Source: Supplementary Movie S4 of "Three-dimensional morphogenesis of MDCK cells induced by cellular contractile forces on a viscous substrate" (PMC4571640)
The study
The authors culture MDCK (canine kidney epithelial) cells on Matrigel, a viscous extracellular-matrix gel, and ask how substrate viscosity and cellular contractile force relate to the shape of the cell colonies. Viscosity is altered with genipin, a cross-linker of amino groups (0, 0.25 or 0.50 mM).

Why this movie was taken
It belongs to a set (S4 to S6) comparing the gel around the cells on substrates of different viscosity. The caption does not name the condition; from the order it is probably untreated Matrigel (0 mM genipin), but this is not certain. Phase-contrast time-lapse, 10x objective, single panel. Latex beads (2 µm) embedded in the gel are marked with magenta spheres; green lines are the bead trajectories drawn by tracking software (in a related figure each line covers 1.5 h). The methods give one image every 5 min; no clock is printed. The white scale bar has no printed length (50 µm in the related figure).

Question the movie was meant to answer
Do the beads in the gel around the cells change position over time, and if so where, in what direction and how far?

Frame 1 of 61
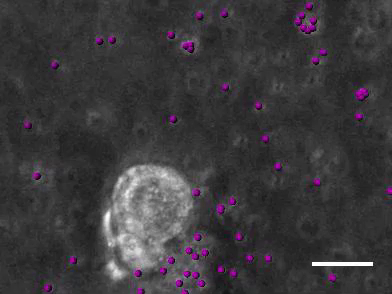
The system is a small colony of MDCK epithelial cells mechanically coupled to the Matrigel beneath and around it. Matrigel is a basement-membrane extract rich in laminin and collagen IV. In epithelial cells generally, integrins grip such a matrix, cadherins join neighbours, and actomyosin contraction loads both sets of adhesions. A mostly elastic gel would stretch until it balanced this pull, whereas a viscous one can keep flowing under sustained force, letting the colony draw in matrix and round up instead of spreading. The embedded 2 µm beads report gel displacement, so the experiment asks how far the cells' forces reach and in which direction they move the matrix.

The colony is already compact: its cells form a rounded, phase-bright mass with a smooth border and a smaller lobe attached, about 65 µm across the main body if the bar is 50 µm. That contour suggests cohesion and tension at its edge, though a single frame cannot show force. A bright, narrow band along one flank may be a flattened cell or a fold of the edge. Whether a lumen exists is unclear. One bead abuts the colony, many lie beside the smaller lobe, and others sit well over 100 µm away, providing near and far probes. No trajectories have accumulated, so this is the positional baseline; any gel deformation before filming is invisible.

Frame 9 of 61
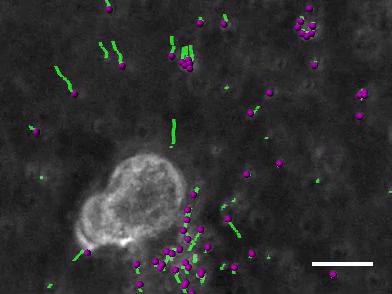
The colony is pulling the gel inward: beads on opposite sides move toward it, those above it downward and those below it upward, which stage drift cannot explain. Actomyosin tension transmitted through integrin adhesions probably drives this. One bead above the colony advances about 22 µm (if the bar is 50 µm), quickly at first and then slowing near the cells, where its marker is lost. Beads over 100 µm away on the upper-left side travel just as far, at a steadier pace, while the most distant ones on the right barely move. The pull is therefore long-ranged but uneven, perhaps because adhesion, gel thickness or bead depth differs. Without a release of tension, viscous flow and elastic stretch look alike.

The cells also move and rearrange. The main body advances about 10 µm toward the beads above, and most beads below rise by a similar 4-11 µm, so that gel may simply be towed behind. The smaller lobe swings clockwise around the main body and merges more broadly with it. MDCK groups are known to rotate collectively (PMC9943890), so directed crawling may add to contraction here.

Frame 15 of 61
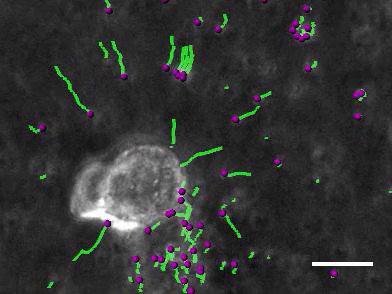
The colony is still hauling the gel in, and the inflow on its right side speeds up. If the bar is 50 µm, beads about 45-95 µm from the right edge move 11-18 µm toward the cells; the one already followed there moved about 9 µm over the longer previous interval. A newly marked bead nearer the border covers about 23 µm in 20 min and reaches it, where its marker is lost. At the lower right, by contrast, a bead that had moved about 17 µm now covers only 7 µm, so the pull is shifting between sectors and not simply spreading. Beads near the upper-right corner also creep inward, by about 4-5 µm. The upper-left bead keeps almost the same pace (about 21 µm), without the slowing expected if elastic recoil were balancing the pull. That favours viscous flow, though rising contraction could mimic it. A bead at mid-distance on the right barely shifts while farther ones move, perhaps because it lies deeper.

The smaller lobe continues clockwise and the lower flank retracts upward, as its phase-bright band thickens, perhaps a folding or thickening edge. The bead beneath it moves inward and against the rotation, so contraction or edge retraction explains its path better than rotational drag.

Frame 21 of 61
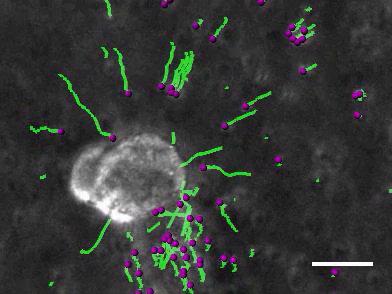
The colony is still reeling in gel, with no sign of elastic resistance stopping it. The upper-left bead covers about 27 µm (if the bar is 50 µm), slightly more than before, and reaches the cell border. A previously sluggish bead to the left now advances about 16 µm, while beads above travel 14-16 µm. Upper-right beads keep creeping about 5 µm and the farthest right ones scarcely move, so the pull weakens with distance on that side. Sustained motion fits viscous flow under steady contraction, though increasing force remains possible.

The cells are also rounding into one mass: the smaller lobe rises clockwise, its cleft softens, and the bright band slides around the lower-left edge. The upper-left bead veers clockwise on nearing the border, suggesting that rotating cells drag adjacent gel. The colony also shifts upward by several micrometres, which may contribute to the roughly 5 µm rise of beads below; contraction better explains beads above moving against that shift.

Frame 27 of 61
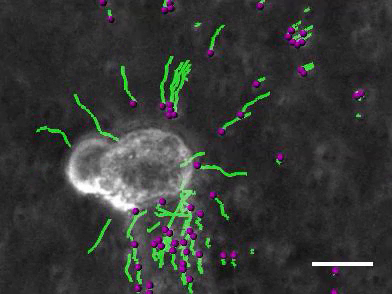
The colony keeps reeling in gel, but the pull has become more lopsided. Beads above travel about 16-17 µm (if the bar is 50 µm), no slower than before, and the left-hand bead covers about 14 µm to reach the smaller lobe. Beads below rise 4-7 µm, while those nearest on the right move only about 5-8 µm, less than the 13-19 µm seen there earlier. Local elastic resistance or weaker traction could explain that slowing; the undiminished flow above still fits a viscous gel.

The cells change shape as well. The lower flank retracts upward by about 9 µm while the right edge extends toward its nearest bead, elongating the colony. The lobe now bulges as a distinct rounded unit with a clearer cleft, so my earlier reading of merging into one mass was premature. The upper-left bead ends beside that cleft, and the left bead bends down toward the lobe, against clockwise rotation, so the lobe probably exerts its own traction.

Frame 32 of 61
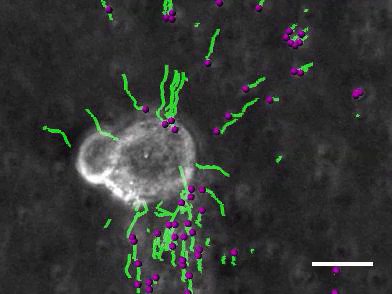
The colony keeps drawing in gel while it shortens and rounds. Its lobe end retracts about 7 µm (if the bar is 50 µm), the upper border advances by a similar amount, and the lower flank rises, reversing the earlier elongation. Tension at the edge and between cells could drive this, helped by crawling. The lobe still swings clockwise but stays a distinct bulge, and the bright lower-left band thins and breaks into knobs, perhaps an unfolding edge or blebs.

Beads above move about 12 µm and reach the border, partly because the border comes to meet them. One at the upper left instead travels about 11 µm mostly along the edge, clockwise, supporting drag by rotating cells. Beads below rise only 3-5 µm.

On the right, beads cover about 10 µm again, which weakens my suggestion of lasting elastic resistance there. At the upper right, a farther bead gains on a nearer one (4 µm), so gel is probably being compacted near the cells, unless the two lie at different depths.

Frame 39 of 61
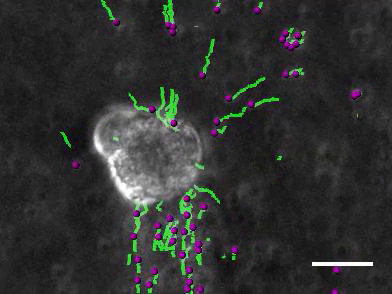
The colony is turning as it hauls in gel, and the two motions reach different distances. The lobe swings roughly 40° clockwise around the main body, its cleft still distinct. The bead beside it slides about 5 µm along the border in the same sense (if the bar is 50 µm), but beads farther out move mainly inward. Crawling cells therefore probably shear only the adjacent gel, while contraction pulls on a much wider zone. The lower end of the bright band hardly moves as the lobe swings, so cells may be sliding past one another instead of rotating as a rigid unit.

On the upper right, two outer beads advance about 16 µm, a nearer one 11 µm and the nearest only 2 µm, strengthening the case for compaction against the cells. Beads above cover 7-12 µm, and most below 3-6 µm.

The lower-left band is thick and continuous again, so its earlier thinning was not lasting unfolding.

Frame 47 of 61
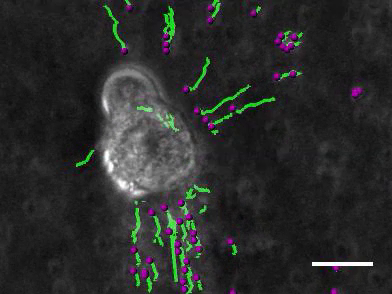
The colony elongates as its lobe crawls or extends outward, while the cells keep hauling in gel. The lobe swings about 30-35° further clockwise and its tip advances steadily by about 31-34 µm (if the bar is 50 µm), leaving a narrower neck; the rounding seen earlier was temporary. Beads ahead of the tip come to meet it, the upper-left one by about 25 µm and a central group by 10 µm at the rear and 16 µm at its leading bead, so that gel is being stretched toward the lobe. A pushing lobe would drive these beads away, so its cells are probably gripping the gel and pulling themselves forward. The main body follows by about 10 µm, suggesting that cell junctions transmit tension.

On the upper right, one bead covers about 28 µm while two beads nearer the border move only 5-9 µm, again consistent with compaction or different depths. Beads below rise 7-11 µm, faster than before and at about the pace of the body ahead of them. The long straight line there appears abruptly and is probably a tracking error, not rapid flow. The farthest right beads remain nearly still.

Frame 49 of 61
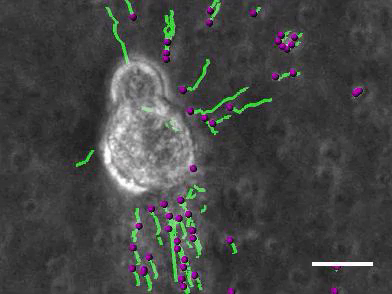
The lobe keeps crawling or extending outward, and its pull on the gel ahead of it strengthens. Its tip advances about 6 µm (if the bar is 50 µm) and swings slightly clockwise, while a clearer cleft on its right flank leaves it joined to the main body by a narrower neck. The upper-left bead jumps about 11 µm in one frame to meet the tip, where its marker is lost. In the central group, the two leading beads move about 7 µm and the trailing one under 5 µm, so this gel is being stretched toward the lobe, as expected if its cells grip and pull it.

Beads below still rise only 2-3 µm, their earlier pace, as the body's lower flank lifts by a similar amount. The speed-up is therefore local, probably reflecting stronger or closer traction at the lobe rather than a colony-wide rise in contraction. On the right, the nearest upper beads turn toward the neck, moving 3-5 µm. The untracked bead appearing at the right border is newly detected and shows no movement.

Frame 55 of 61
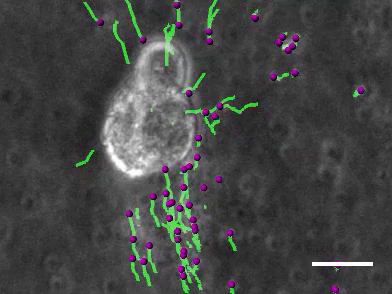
The lobe is swinging on around the main body, and the zone of strongest gel pull swings with it. It turns about 20° clockwise and its tip shifts roughly 25-30 µm (if the bar is 50 µm), sweeping over the central beads, whose markers are lost at its border. A bead on the side it is leaving covers about 20 µm but slows to roughly half its pace at the end, while one newly ahead of the tip moves at about 8 µm per frame. The pair farther clockwise moves at least twice as fast as before. This supports the lobe's own cells as a major source of traction, probably gripping fresh gel as they advance.

The main body follows: its lower flank lifts about 12 µm and beads below rise 6-11 µm, close to their earlier pace. Distant right-hand beads move little, so stage drift cannot explain this. The lobe's left cleft fills into a broad shoulder while the right one persists, so the narrowing neck noted earlier was temporary; cells have probably rearranged there without separating.

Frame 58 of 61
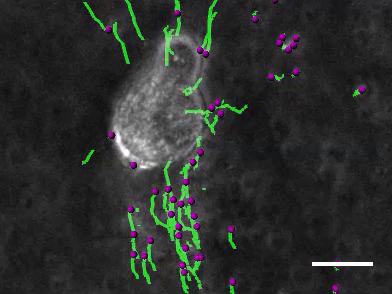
The colony keeps migrating as a whole while hauling in gel, and its path now bends sideways. The lobe turns only a few degrees further clockwise, but its tip moves about 15-17 µm sideways (if the bar is 50 µm) while the main body shifts about 7 µm the same way. The rear flank lifts about 7 µm and the tip advances only 2-4 µm, so the colony shortens, probably because contraction pulls the rear after a gripping lobe. The shoulder straightens and the right cleft shallows, giving a pear-shaped colony, so the lobe is again joining the body more broadly.

The pull still follows the lobe: the pair ahead of it covers 17 and 11 µm, the trailing bead gaining, as compaction predicts, while the upper-left bead left behind slows almost to rest. Beads below rise 3-5 µm. Beside the right border, two beads instead move 5-6 µm outward and toward the lobe, probably pushed or carried by the advancing body, so local gel motion is not purely inward. The farthest beads stay nearly still. Markers newly appearing along the bright edge cannot establish gel flow.

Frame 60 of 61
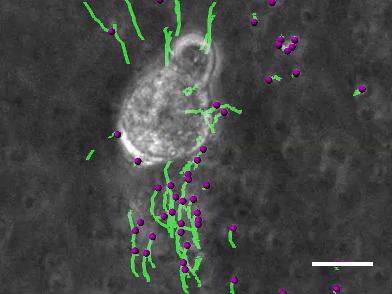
The colony keeps migrating toward the side its lobe is swinging to, taking nearby gel with it while still drawing in gel from farther away. If the bar is 50 µm, the lobe shifts about 10 µm sideways and the main body only about 5 µm, while the rear flank lifts about 3 µm. The lobe therefore leads and continues its clockwise swing, with the body following at about half its pace, as expected if the lobe's cells pull and the junctions tow the rest; crawling by the body's own cells may contribute.

The lobe sweeps over the pair ahead of it, whose markers are lost at its border. Beads below rise 2-4 µm and veer slightly in the direction of migration, and upper-right beads creep 1-3 µm inward. The bead left behind still advances about 3 µm, so its near-stop was temporary. Beside the right border, beads again move outward, by about 3-5 µm, as the body advances toward them. The farthest bead on the right barely moves.

A notch reopens on the lobe's trailing side, so the broader joining I noted last time did not last; a focus change may sharpen it.

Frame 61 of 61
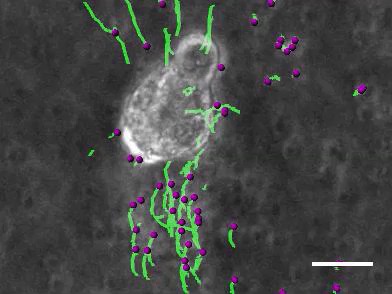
The colony ends the film still migrating toward its lobe's leading side and drawing in gel, with no sign of recoil. In this single step the lobe shifts about 4 µm sideways (if the bar is 50 µm) and the main body about 2 µm, so the lobe probably still leads, with junctions towing the rest. Its trailing notch stays open, so it is a lasting feature and not just focus. Beads below rise 1-2 µm and veer with the migration, the upper-left bead follows by about 3 µm, and those beside the right border barely move. Markers newly shown beside the lobe and lower-left edge carry no motion information.

Over the whole film, gel ahead of and beside the colony moved inward by tens of micrometres and gel behind followed it, while the farthest right-hand beads stayed nearly still. Flow was already fast ahead of the advancing body early on, when the lobe still trailed, and only later was it centred on the lobe. Such sustained inflow suits a gel that flows under traction, as a viscous one would. Without relaxing contraction, though, increasing force on an elastic gel cannot be excluded.

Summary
MDCK cells joined by junctions act as one contractile, crawling body: actomyosin probably loads integrin adhesions, and the gel is drawn toward the colony. At 5 min per frame (track lengths agree), the film lasts about 5 h. Distances assume a 50 µm bar.

By frame 9 (40 min), gel ahead of the colony was flowing toward it and gel behind was rising after it, while the body had already advanced about 10 µm. By frame 21 (1 h 40 min), one bead had travelled about 75 µm to the border. The lobe meanwhile swung clockwise from the rear to the front, nearly half a turn overall, extending strongly by frame 47 (3 h 50 min), when gel just ahead of it moved fastest. The colony alternately lengthened and rounded.

Viewed end to end, the main body travelled about 75 µm while distant beads stayed nearly still. Migration ran from the start, slowed to about 3 µm between frames 32 and 39 while the lobe swung, then resumed. It contributed to beads meeting the border ahead and following behind.

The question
Yes. Beads ahead of the colony moved against its travel by about 65-75 µm before reaching it (frames 1-39), so the gel was actively pulled. Beads behind followed it by roughly 50-60 µm over the film, slightly less than the body itself. A cluster nearly 200 µm away crept inward about 20-27 µm, whereas the farthest right-hand beads moved only a few micrometres. Faint gel texture there shifted under about 10 µm, so drift cannot explain the pattern. Some beads beside the border slid along it or moved outward (frames 32, 58 and 60).

The companion movies put this in context. Over 1.5 h the median bead moved about 14 µm here, but about 2 µm in S5 and under 1 µm in S6. If the order is 0, 0.25 and 0.50 mM genipin, cross-linking nearly abolishes gel flow around the cells. These are single colonies with different bead layouts, and force was not measured.

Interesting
First, the lobe circles the body until it leads. Early on, gel flowed fast ahead of the advancing body although the lobe trailed; from about frame 43 the strongest pull followed the lobe. The lobe may hold leader cells that steer the colony, or may swing into a front set by the whole group. Confidence is moderate that it pulls late in the film; nuclear and adhesion labels, followed by laser ablation of the lobe, would test this.

Second, the colony translates while gel ahead comes to meet it and gel behind follows. Beads behind move in a hazy strip about as wide as the colony, perhaps compacted or lifted gel in tow, and some beads ahead remain visible inside the outline (frames 32-37), so gel may pass under or over the cells. Net migration is certain, but the mechanism is a guess. Three-dimensional imaging of labelled matrix would show where this gel goes, and blocking β1-integrin or myosin II would separate grip from contraction.

Third, viscosity alone may not explain the contrast between gels. In companion movie S1, apparently a falling-ball test, balls keep sinking in tubes labelled NT, 0.25 and 0.50, but the last falls only about a quarter less far than the first. Bead motion around cells differs more than tenfold, so cross-links may add elasticity or alter adhesion and contraction. Under contractile carcinoma cells, Matrigel has been described as elastic over minutes but creeping and breaking irreversibly over hours (PMC6834294), so plastic yield is another explanation for the sustained inflow. This comparison is suggestive only, because the gel state and time scale of S1 are not known. Releasing tension with a myosin inhibitor and watching whether the beads spring back would separate flow or yield from elastic stretch.

